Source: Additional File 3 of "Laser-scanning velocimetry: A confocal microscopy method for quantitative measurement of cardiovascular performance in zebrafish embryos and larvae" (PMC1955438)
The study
The authors develop a non-invasive way to measure blood cell velocity in living zebrafish from confocal line scans, and apply it to drug treatment, normal development and gene knockdown. One gene tested is ccm2, which encodes OSM, a scaffold protein for MEKK3; its mutation in humans causes cerebral cavernous malformations.

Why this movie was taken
To look directly at blood cells in the aortic arch region of the outflow tract. Left panel ("Control"): control embryo. Right panel ("OSM"): embryo injected at the 1- to 4-cell stage with a translation-blocking morpholino against ccm2/osm. The images are greyscale transmitted light, probably DIC, with no fluorescent marker; erythrocytes are seen by their own contrast. The stage is probably 26-28 hours post fertilization, as for the related still images. The frame interval is not stated for this file (related DIC movies were recorded at 15 ms intervals), and no clock or scale bar is visible in the frames supplied.

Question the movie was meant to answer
How do erythrocytes travel through the aortic arch in each embryo, and does this differ between control and OSM morpholino?

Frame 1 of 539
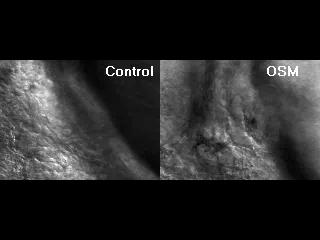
At about a day of development, the zebrafish heart is still a simple tube, and its contractions push primitive erythrocytes out through the outflow tract into the first aortic arches, which carry them around the pharynx to the dorsal aorta. Endothelium lines this route. Each beat should send a pulse of cells forward, with their progress between beats depending on heart output, vessel calibre and downstream resistance.

The morpholino blocks translation of OSM (CCM2), a scaffold for MEKK3. In other zebrafish and mouse work, loss of CCM2 disturbs endothelial signalling and junctions, leaving the heart dilated and vessels malformed or closed to flow. The test here is whether erythrocytes still get through the arch.

In the control, a smooth, pale strip of tissue borders the denser, granular embryonic tissue, and a small rounded profile near that border could be an erythrocyte, though a single frame cannot confirm it. In the morphant, cord-like tissue converges on a coarser mass, and a faint curved outline beside it may be the wall of a thin-walled chamber or vessel. The two embryos may be lying at different angles, so this contrast in anatomy is not yet a phenotype. Flow in either embryo can be judged only once cells move.

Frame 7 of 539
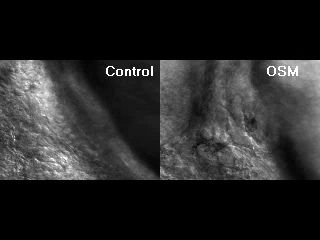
The control heart is probably starting to eject, because the file of erythrocytes along the border steps forward together. The movie gives a new image only about every four frames, so this interval holds just two distinct views, and the 15 ms spacing of the related movies cannot be assumed here. Between them the rounded profile and the fainter ones behind it move by roughly one cell diameter, from the fainter, deeper end of the border toward its sharply focused end, and more cells come into view behind. Cells shifting together are in a lumen, probably the arch, but one step does not establish net flow.

In the morphant, the cord-like tissue and coarse mass hold still and the wedge between the cords contains no erythrocyte. Beside them, the faint curved outline fades and the shaded boundary softens. This suggests a moving wall, perhaps heart or pericardium, so the heart may be contracting; wall motion alone does not establish that blood is ejected into the arch.

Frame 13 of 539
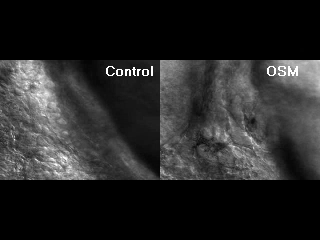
The control heart is in its ejection stroke and drives a file of erythrocytes along the arch. Between two successive images the whole file jumps roughly three cell diameters in the same direction as the earlier step, toward the sharply focused end of the border, and crowded cells follow from the deeper end. The order of the cells is kept, so this is blood moving through a lumen, and the fast stroke defines which way is downstream. The stillness between jumps is not physiological: the same image is repeated for about four frames.

In the morphant, a curved, shaded outline reappears beside the stationary cords. Its fading and return fit a beating heart or a displaced pericardial wall better than steady focus drift. The wedge between the cords still holds no erythrocyte, so at this point the wall motion is not matched by visible blood movement. Both embryos change in the same frame because the two panels are refreshed together.

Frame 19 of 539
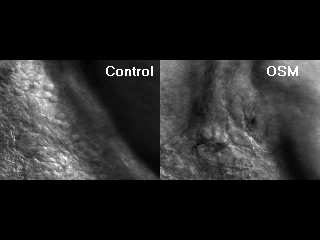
The control arch is finishing one stroke and entering its slow phase. The file advances by another one and a half to two cell diameters and comes to rest as two clusters with single cells behind them. In the next distinct image the cells hold almost exactly the same places. Repeated frames lengthen the pause, but two different images agree, so the blood really has slowed, as expected once ejection ends and driving pressure falls.

The morphant's outflow now receives blood. Two rounded erythrocytes appear in the pale wedge between the cords in a single image step, where the lumen was empty before, while the shaded wall beside the cords is at its darkest. The wedge is therefore a lumen, and arrival during a wall excursion fits delivery by a heartbeat. The cells crossed the intervening distance between two images, so their route in is not seen, and neither has yet been followed onward.

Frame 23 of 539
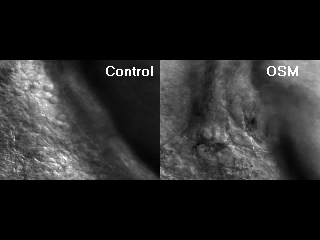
The control erythrocytes are almost stalled in the arch, as expected if the last pulse is spent and the next has not arrived. Clusters keep their places and spacing across a new image; only the fainter cells toward the deeper, upstream end shift slightly. Cells that hold position this closely feel little driving pressure.

In the morphant, the two erythrocytes that have just entered the wedge also hold their places through this image change, while the wall beside the cords begins to relax: its mottled texture smooths out and its upper shaded edge shifts. The neighbouring cords remain sharp and fixed, which argues against a whole-field focus change and favours local motion of the heart or pericardial wall. Because the cells were absent a few frames ago, they are circulating cells rather than resident tissue cells, and their arrival argues against a sealed lumen. They may be waiting between strokes; whether they go forward or back will show how well this heart moves blood.

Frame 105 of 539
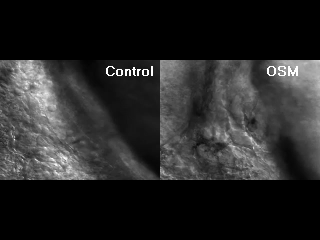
The control arch moves blood in a ratchet, while the morphant's blood swings to and fro. In the control, each beat brings a fast jump of the cells downstream over two or three images, around frames 41, 71 and 101. A slow drift the opposite way follows, which carries clusters back about one cell diameter before the next jump. The reverse drift is small, so the cells gain ground each beat. Some rounded profiles deeper in the granular tissue never move and are probably resident cells.

In the morphant, erythrocytes pass from the wedge into a narrow channel leading out of it, through the tissue beside the moving wall. A pair in this channel keeps its spacing as it slides back toward the wedge by about three and a half cell diameters (frames 50–58), pauses, then is driven forward again as the wall darkens (frame 67). Two cells resting together in the wedge are likewise swept off around frame 93. The outflow is open, but much of each stroke seems to be returned, probably as reflux through a valveless heart or against a high downstream resistance.

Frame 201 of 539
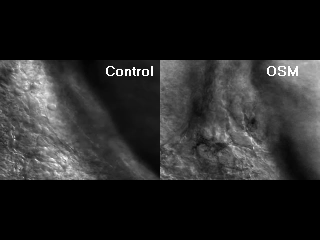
The morphant heart is still beating and its blood still reverses, though fewer cells are present. Early in the interval two erythrocytes in the channel slide toward the wedge as the wall pales and return as it darkens; a lone cell does the same around frames 127–139 and then leaves. For about a beat the channel and wedge are empty while the wall keeps moving, so the supply of cells, not contraction, lapses. Cells then reach the wedge from its far end, linger there around frames 173–181, and are carried out along the channel near the end as the wall tightens. The lumen therefore carries cells through.

The control arch also carries few cells now, which lets single ones be followed. Three isolated erythrocytes drift back by about a cell diameter between frames 173 and 190; the next stroke then carries those still in view downstream by roughly three diameters per image. What looked like cells appearing at different places is the same few cells in the fast phase.

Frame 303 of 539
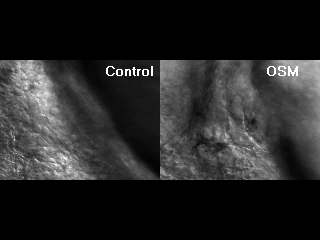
The morphant's blood is flowing backward at the end of this interval. The previous stroke carries three erythrocytes out of the wedge into the channel by frame 296. As the wall then relaxes and pales, the trio slides back more than three cell diameters, and by frame 303 two of them lie in the wedge again. The rounded texture appearing there is thus reflux, not a fresh ejection. On the far side of the coarse mass, a single erythrocyte-like cell enters a second, narrower channel around frame 241 and creeps steadily along it, about two cell diameters in more than two beats, without visible reversal. Little of the pulse reaches that vessel, as in a small side branch or vein.

The control sends a lone erythrocyte about seven diameters downstream between frames 194 and 207, lets it slip back less than one, then sweeps it away on the next beat. By the end another isolated cell lingers and starts to slip back. Both hearts therefore allow some reverse flow, but the morphant's is several times larger.

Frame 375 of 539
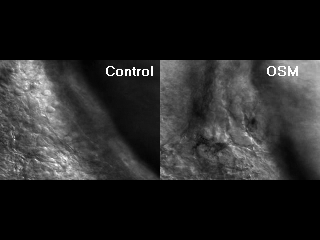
The control heart is delivering more erythrocytes to this arch than in the last cycle I described. A crowded file enters from the deeper end, jumps downstream around frames 351–360, and a small group then lingers. From frame 364 the group drifts back by about one cell diameter with its spacing kept, so it is the same cells slipping back rather than others taking their place. Such reflux is expected before outflow valves form; in older zebrafish hearts, reversing flow is well documented until valves develop (PMC2773122). The sparse spells noted earlier were probably fluctuations in cell supply.

The morphant also carries a burst of cells. Two lie in the wedge around frames 321–334 and are swept off with the next stroke. A clump in the channel then slides back about four diameters between frames 347 and 356 and is driven forward again by frame 364, as the wall darkens. Another single cell occupies the wedge near the end. The slow cell in the second channel speeds up and leaves by about frame 360. The morphant's problem is thus not absent transit but how much of each stroke runs backward.

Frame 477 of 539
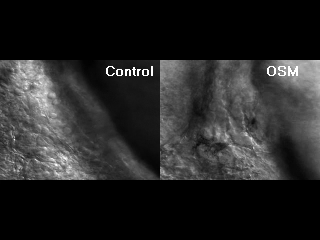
The morphant's contraction visibly moves erythrocytes from the wedge into the channel, and relaxation brings them back. Several cells now reach this outflow. In this beat two lie in or at the mouth of the wedge and stay nearly still (frames 457–462). As the neighbouring wall darkens and sharpens, the same cells move off along the channel by about three cell diameters (frame 470). They hold briefly, and by frame 477, with the wall relaxing, they are already two diameters back toward the wedge. The clearing of the wedge was therefore forward transit, not a loss of focus, and the gain is partly undone within the same beat.

The control arch holds a crowded file. A stroke around frames 453–462 carries it downstream, with new cells following from the deeper end, and the clusters then slip back only about one to one and a half diameters. Both embryos show stop-and-go movement with reverse flow, but the control keeps most of each stroke. Neither tissue has visibly remodelled. A second cell begins creeping along the morphant's narrow side channel, without reversal.

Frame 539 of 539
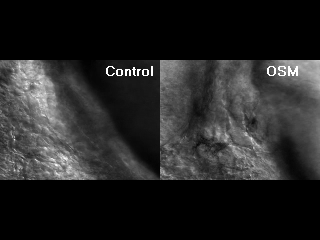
The control heart keeps ratcheting erythrocytes through the arch to the end. Cells slip back about one diameter between frames 490 and 512, a stroke around frames 513–521 carries them downstream and draws a new row in from the deeper end, and the row then stalls and drifts slightly back. The last frame still shows this row, slightly blurred, so the record ends in the slow phase with the arch full.

The morphant's wall also continues to beat and its blood still reverses. A pair slides back toward the wedge around frames 479–482 and is driven forward as the wall darkens; around frames 503–512 two cells again swing back and forward while keeping their spacing. They then leave, and the wedge stays empty through the last beat, with only one cell dipping into the far part of the channel. A second cell creeps along the side channel on the path the first one took. Beating persists, but arrival is less regular and each stroke less effective than in the control. Reflux from a dilated heart, narrow downstream vessels or slight developmental delay could explain this; one embryo per condition cannot separate them.

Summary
The embryonic heart propels primitive erythrocytes through the outflow tract into the aortic arches, one pulse per beat. In the control, each beat drives the cells quickly downstream along the border of the dense tissue, by about seven cell diameters over two or three images, and they then drift slowly back by about one. The net advance is roughly six diameters per beat, and the lumen is never empty.

In the morphant, erythrocytes enter a wedge between the cords and travel along a channel leading out of it. They move forward as the neighbouring wall darkens, again by about seven diameters, but slide back about three and a half as it relaxes, so the net gain is nearer four. The channel is empty around frames 143–165, 245–257 and 516–521. In a second, narrower channel, two cells creep steadily without visible pulsation (about 241–360 and from 470). Neither embryo visibly remodelled.

The morphant wall completes about 22 cycles, one per 25 frames; the control beats about 17 times, one per 32. A new image appears only every 4.2 frames, so true rates cannot be given. If the distinct images were 15 ms apart the morphant would beat near 680 per minute, which is implausible against about 106 at 24 hours (PMC13262856). The comparison of rates also assumes that both panels were sampled alike.

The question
The movie answers this for these two embryos. Control erythrocytes ratchet through the probable arch: fast forward, brief stall, slight slip back. Morphant erythrocytes do pass through, so the route is open, but they swing to and fro and about half of each forward stroke is returned (frames 46–67, 292–303, 347–364, 457–482, 503–512). Peak forward steps are similar, about three and a half diameters per image. What differs most is reverse flow, whose peak is about four times faster in the morphant, and the regularity of cell supply. Cells look equally large in both panels, so the distances can be compared, but absolute speeds cannot be given without a scale and frame interval. With one embryo each and different views, the difference cannot be assigned to OSM loss.

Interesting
The morphant's heart contracts regularly and its forward stroke is not visibly weaker, yet half is lost to reflux. I am confident of the reversal, not of its cause. Loss of CCM2 dilates the zebrafish heart (PMC8175082), and in mice CCM2 is needed for the lumen of the first branchial arch artery (PMC9105545). A dilated heart that cannot hold its output, or a narrow arch that pushes blood back, would both give this pattern. Imaging myocardium, endothelium and erythrocytes together would separate them.

The control also slips back late in each beat, in cells whose spacing is kept. Confidence is high. Reversing flow is known in zebrafish hearts before valves form (PMC2773122), so the morphant may exaggerate a normal feature rather than show a new one. Following the retrograde fraction as valves develop, in many embryos, would test this.

The slow cells in the morphant's side channel take the same path at a similar pace, without visible reversal. It may be a vein or a small branch whose resistance damps the pulse, although migrating cells are possible. Confidence is moderate to low. Labelled erythrocytes and endothelium, or a tracer, would show what it connects to.

